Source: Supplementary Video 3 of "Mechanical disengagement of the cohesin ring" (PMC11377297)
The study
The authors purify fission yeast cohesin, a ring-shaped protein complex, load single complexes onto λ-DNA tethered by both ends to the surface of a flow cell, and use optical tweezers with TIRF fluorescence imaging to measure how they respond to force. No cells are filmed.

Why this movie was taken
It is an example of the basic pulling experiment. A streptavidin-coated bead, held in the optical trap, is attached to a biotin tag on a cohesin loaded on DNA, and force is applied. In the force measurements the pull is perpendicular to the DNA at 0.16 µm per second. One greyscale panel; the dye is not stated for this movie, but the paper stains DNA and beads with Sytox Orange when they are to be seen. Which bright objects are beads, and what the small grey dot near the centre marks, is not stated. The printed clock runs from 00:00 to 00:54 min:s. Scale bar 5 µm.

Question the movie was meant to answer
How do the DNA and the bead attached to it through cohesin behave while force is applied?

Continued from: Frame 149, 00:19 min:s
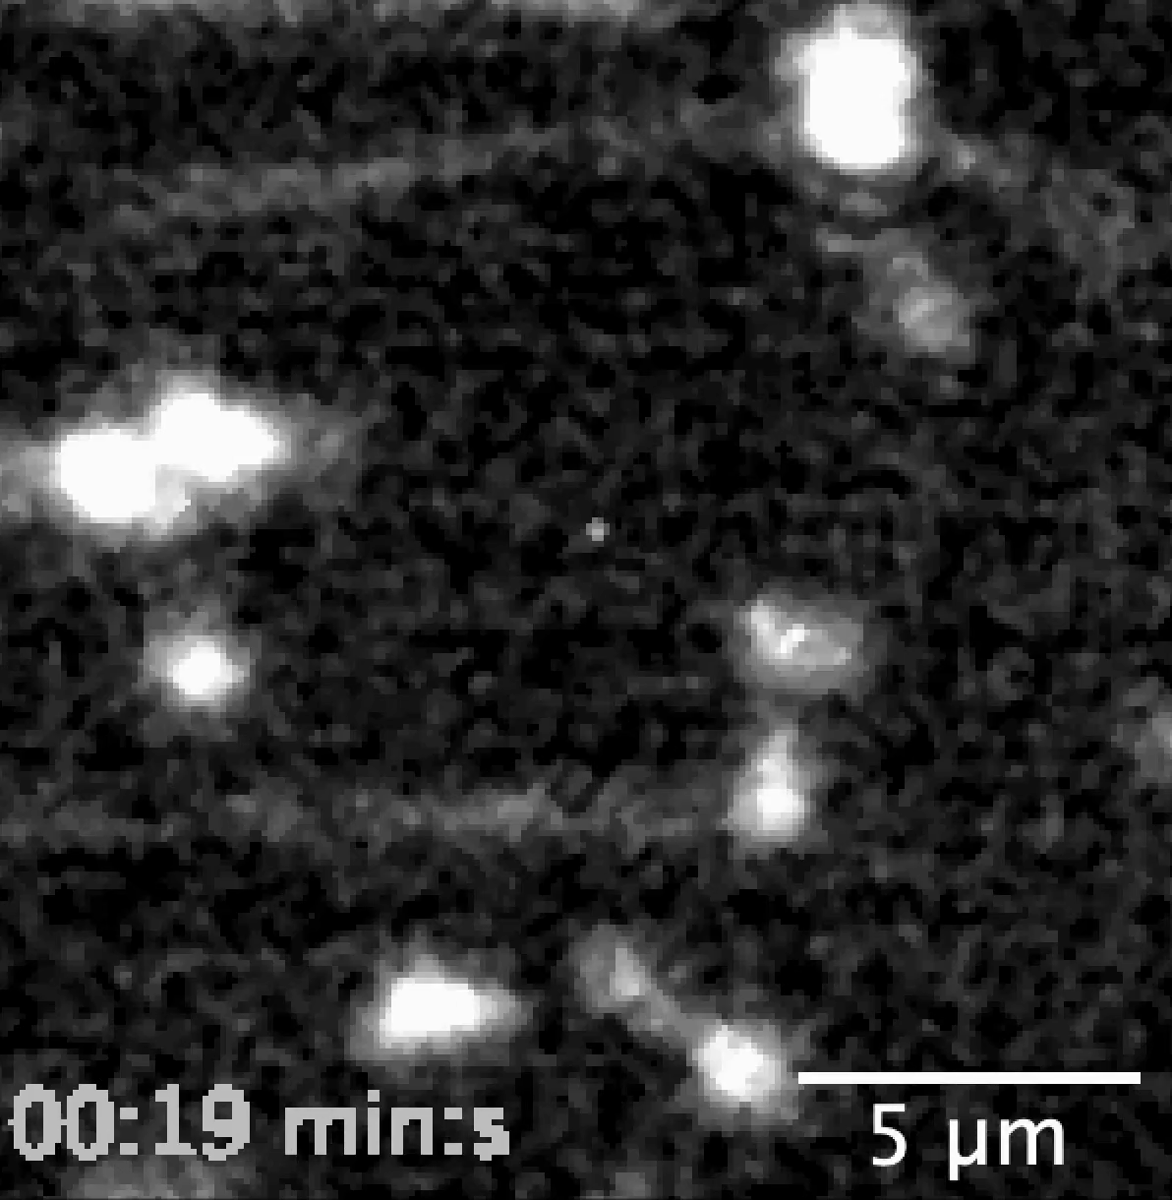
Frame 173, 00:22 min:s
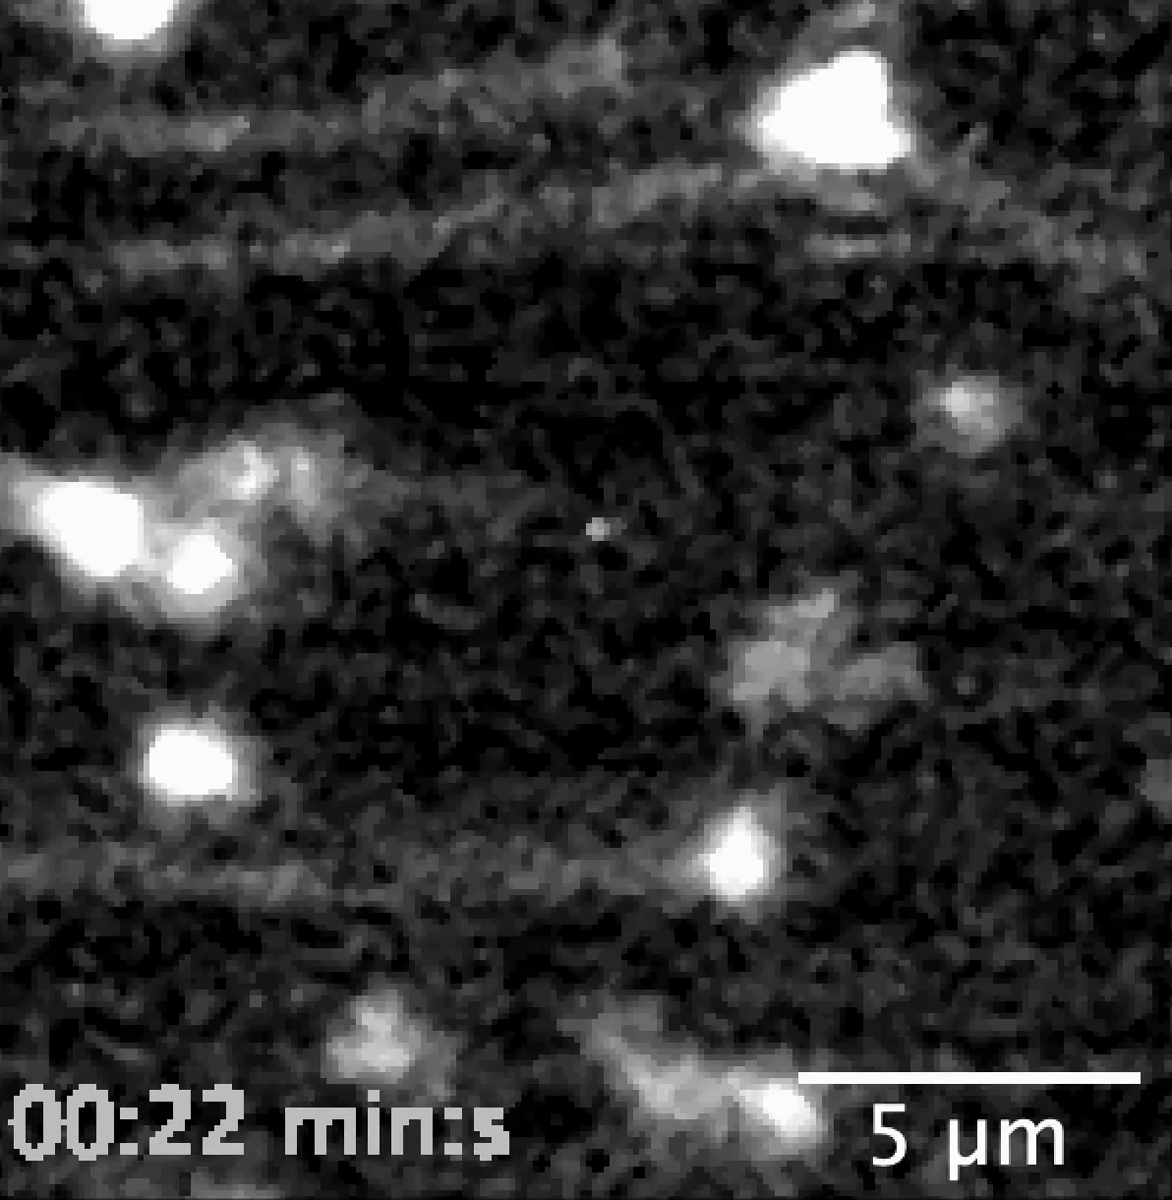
The surface-anchored DNA is being carried steadily past a held bead, so the mechanical chain goes on taking up slack. Both strands, their bright attachments and most neighbouring coils shift about 0.8–1.4 µm the same way, while the bead stays within roughly 0.1 µm. A strand that first showed at the edge of view drifts in with them. The most compact surface-held body advances about 0.25 µm per second by the printed clock and scale bar, so this pull is faster than the 0.16 µm/s of the force measurements, or the scale differs; the larger shifts include thermal motion.

The upper DNA keeps its peak at the bead, clearest at 00:21 as a steep arm on the short side, and now passes along the bead's trailing edge. The peak deepens as the outer parts of the strand recede with their anchors. The incoming strand has a similar slope without visibly reaching the bead, probably set by its own anchors, so slope alone does not prove load. A slack or sliding link still fits; cohesin remains unproven. The lower DNA drifts without peaking.

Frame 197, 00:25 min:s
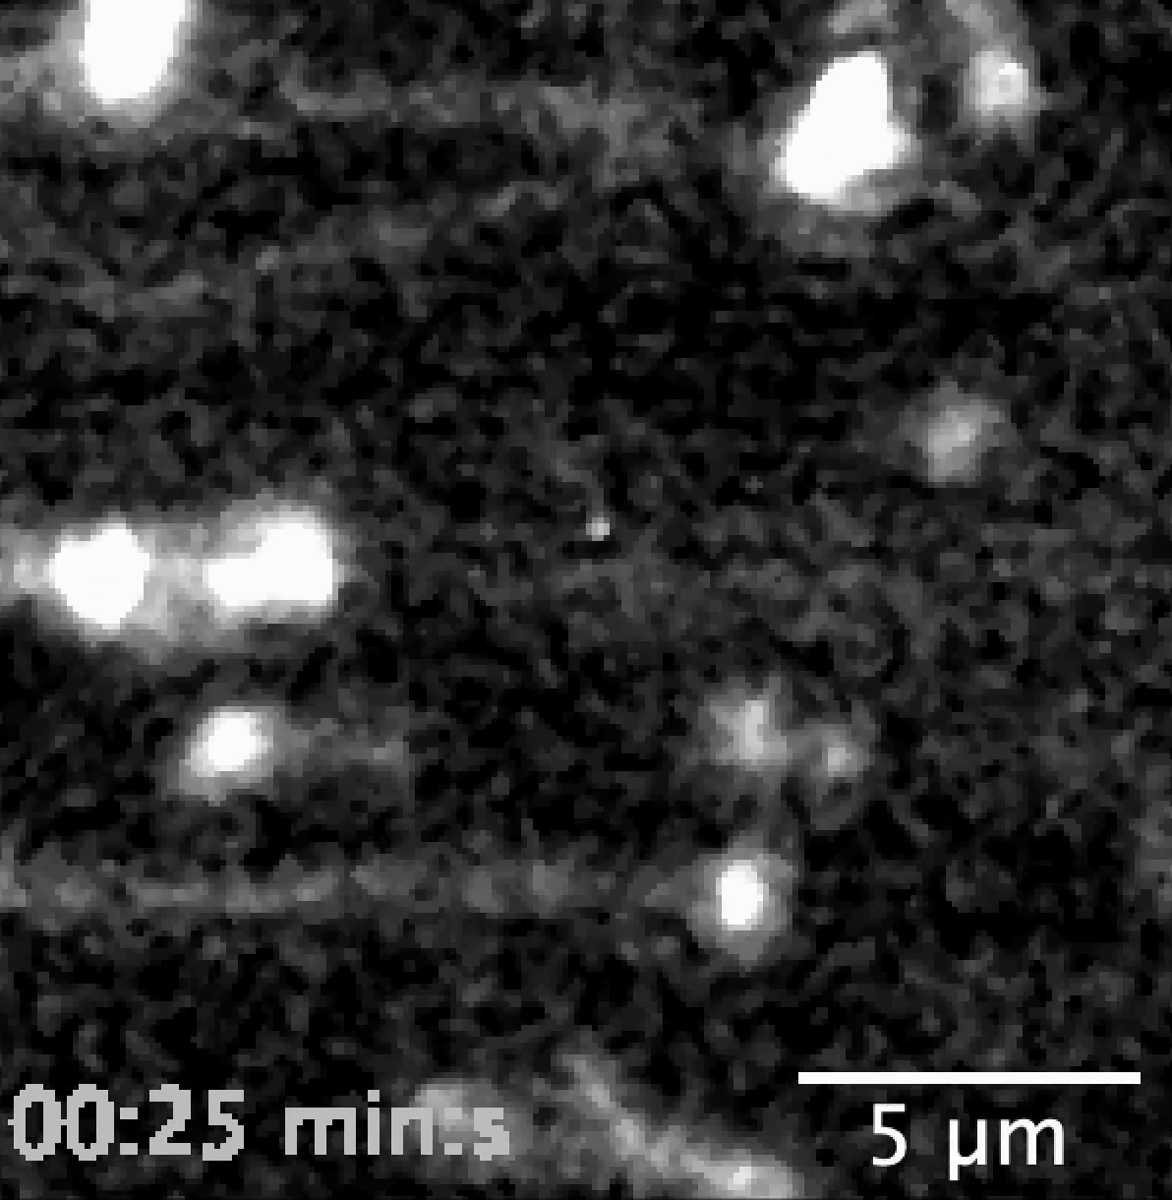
The link between bead and upper DNA is now being loaded more convincingly. The double helix's longer arm drops about 0.6 µm with the surface away from the bead, yet still climbs toward it, so it slopes more steeply at 00:25 than at 00:22. The bead moves less than about 0.1 µm. The short arm falls away steeply at 00:24 and fades at 00:25, but what remains still lies along the line from the bead to this strand's outer end. The incoming strand flattens by 00:25, answering my worry at 00:22 that both strands shared one slope.

Several surface-held bodies shift about 0.5–0.8 µm the same way, in keeping with the steady travel of about 0.25 µm/s. The lower DNA moves with its end body, without peaking.

The loaded arms remain blurred, so the DNA is probably still taking up slack at modest tension, with no sign of rupture. A second body meets the bead at 00:24, and one lies beside it at 00:25. Such contacts keep direct DNA sticking possible; cohesin remains the intended, unseen link.

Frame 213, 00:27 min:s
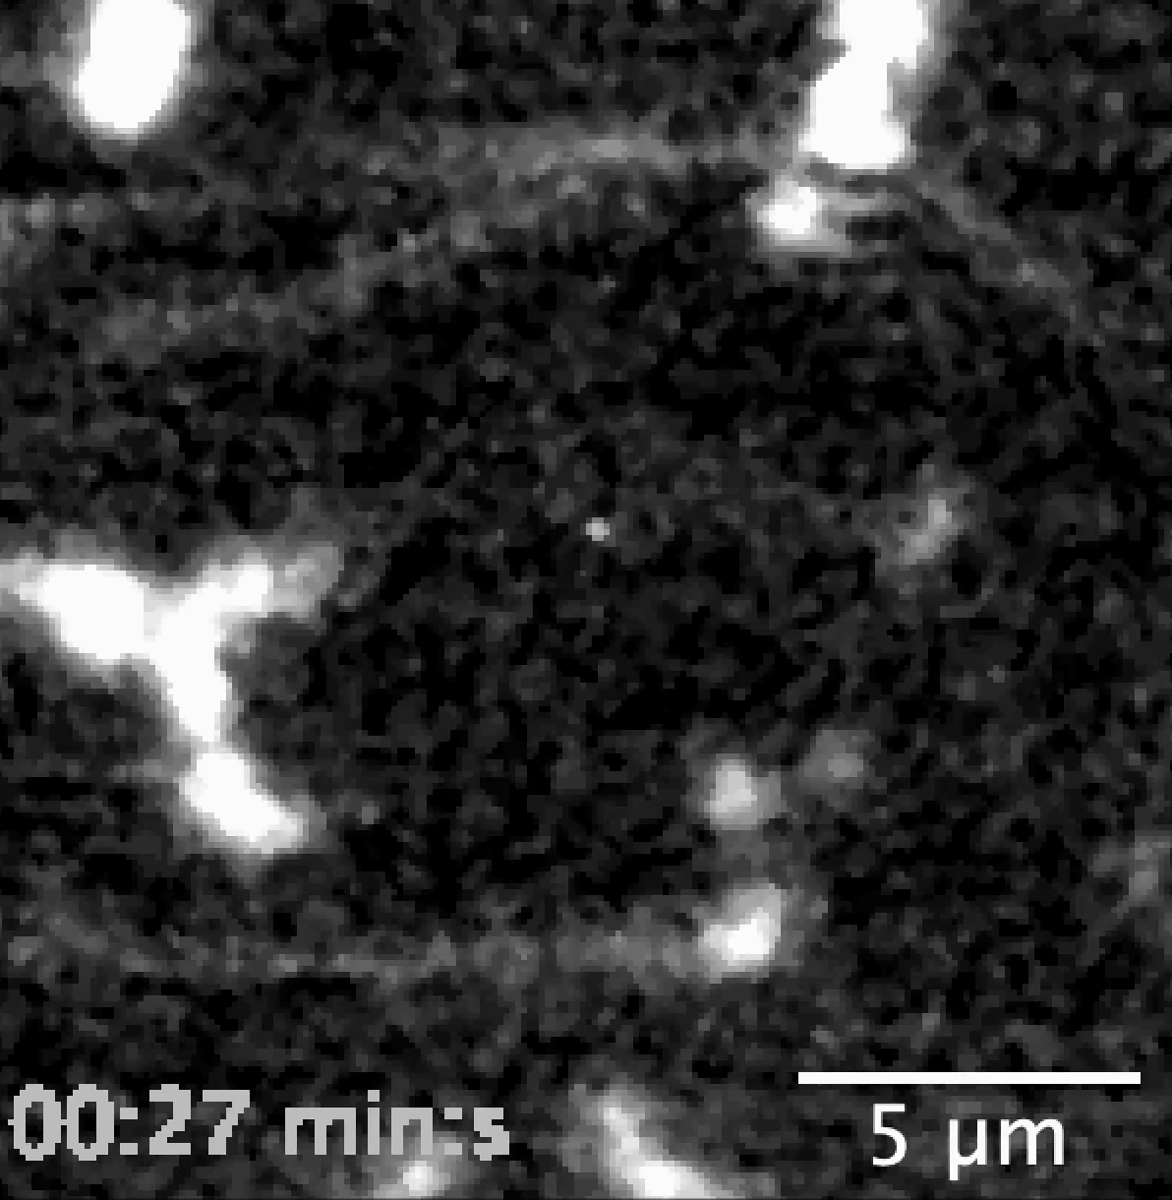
The bead now pulls the upper DNA into its clearest tent so far, so load is reaching the double helix from both sides. The short arm, faint at 00:25, sharpens at 00:26 and by 00:27 is a thin, nearly straight line falling steeply from the bead. Reduced thermal blur there suggests rising tension, though the straight path from one anchor over the bead to the other is still only about 10% longer than the distance between the anchors, so slack remains. The bead stays within about 0.1 µm, though touching material hides its outline, while the lower DNA and neighbouring bodies move about 0.6–1.4 µm away from it, again without the lower strand peaking.

The longer arm is still fuzzy and flattens near the bead, where it overlaps the incoming strand. That neighbour probably ends at its own surface anchor a few micrometres short of the bead, so the tent belongs to one molecule. A small bright body appears at the bead's trailing edge. It lies where the surface movement would have carried the coil seen on the bead's far side at 00:16, so it is probably a singly anchored coil passing the bead rather than cargo. At left, two coils stretch until they touch, probably by thermal motion. Nothing has ruptured.

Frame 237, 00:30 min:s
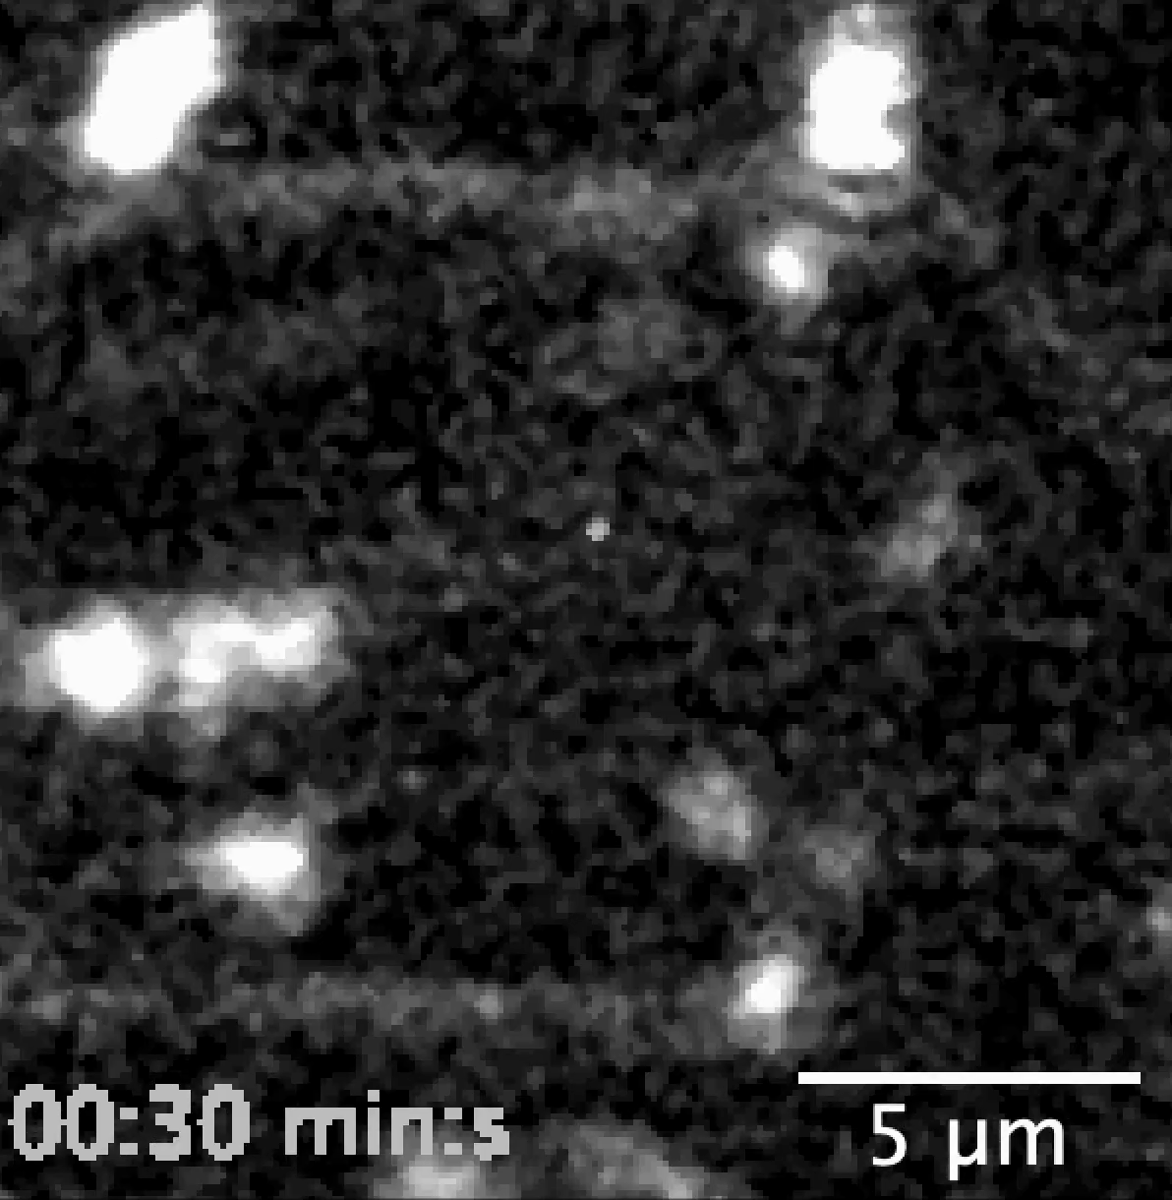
The bead-DNA link probably still holds, although by 00:30 the longer arm has become hard to follow. Through 00:29 the tent persisted, with two strands converging near the bead on the longer side. By 00:30 one of them runs almost level and ends near the bead's trailing edge; it moves with the surface and is probably the unloaded neighbour near its own anchor. Of the steeper, pulled strand only a blurred outer part remains, still on the line from its outer end to the bead. A faint short arm also falls away from the bead, so load persists on that side. A diffuse haze a few micrometres behind the bead could be slack DNA in thermal motion, but one moment does not show release. The tent's path is still only about 15% longer than the distance between its anchors, so such blurring is expected.

Meanwhile the bead stays nearly fixed, as surface-held bodies move about 0.5–0.9 µm away. The small trailing body goes with them, separating from the bead, so it is probably a surface-anchored DNA coil rather than material firmly stuck there. The left coils parted by 00:28, confirming transient contact.

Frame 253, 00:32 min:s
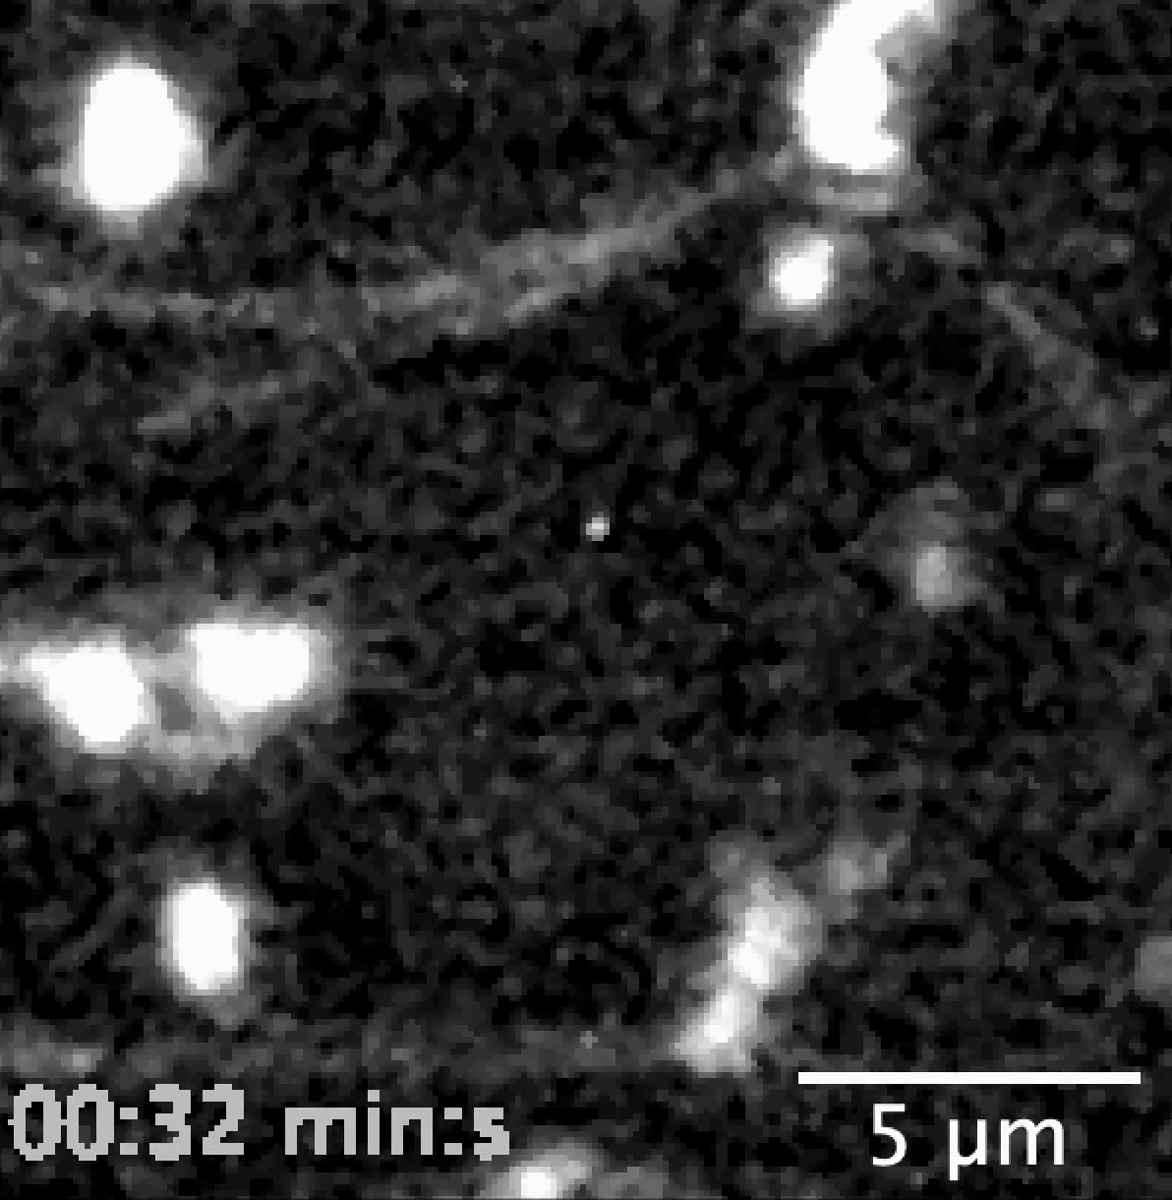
The upper DNA is again visibly loaded. At 00:31 the longer side is still broad and blurred. By 00:32 it has narrowed into a clear arm climbing to the bead's trailing edge, while the short arm falls away steeply beyond it. The return of the same tent supports thermal motion of slack DNA as the cause of the blur at 00:30, although brief slipping and re-catching cannot be excluded.

The bead barely moves, while the left coil and the lower strand shift about 0.7–0.8 µm away, so continued surface travel is drawing in slack. The tent's straight path is now about 18% longer than the distance between its anchors. A level strand overlaps the longer arm partway; it is probably the unloaded neighbour, so the tent can still be one molecule. The longer arm still curves toward its far end, so tension is probably modest.

The small trailing body moves only about 0.3 µm over two seconds, a little less than the surface. That difference is within the wandering of a coil held by one end, so it need not be held by the bead.

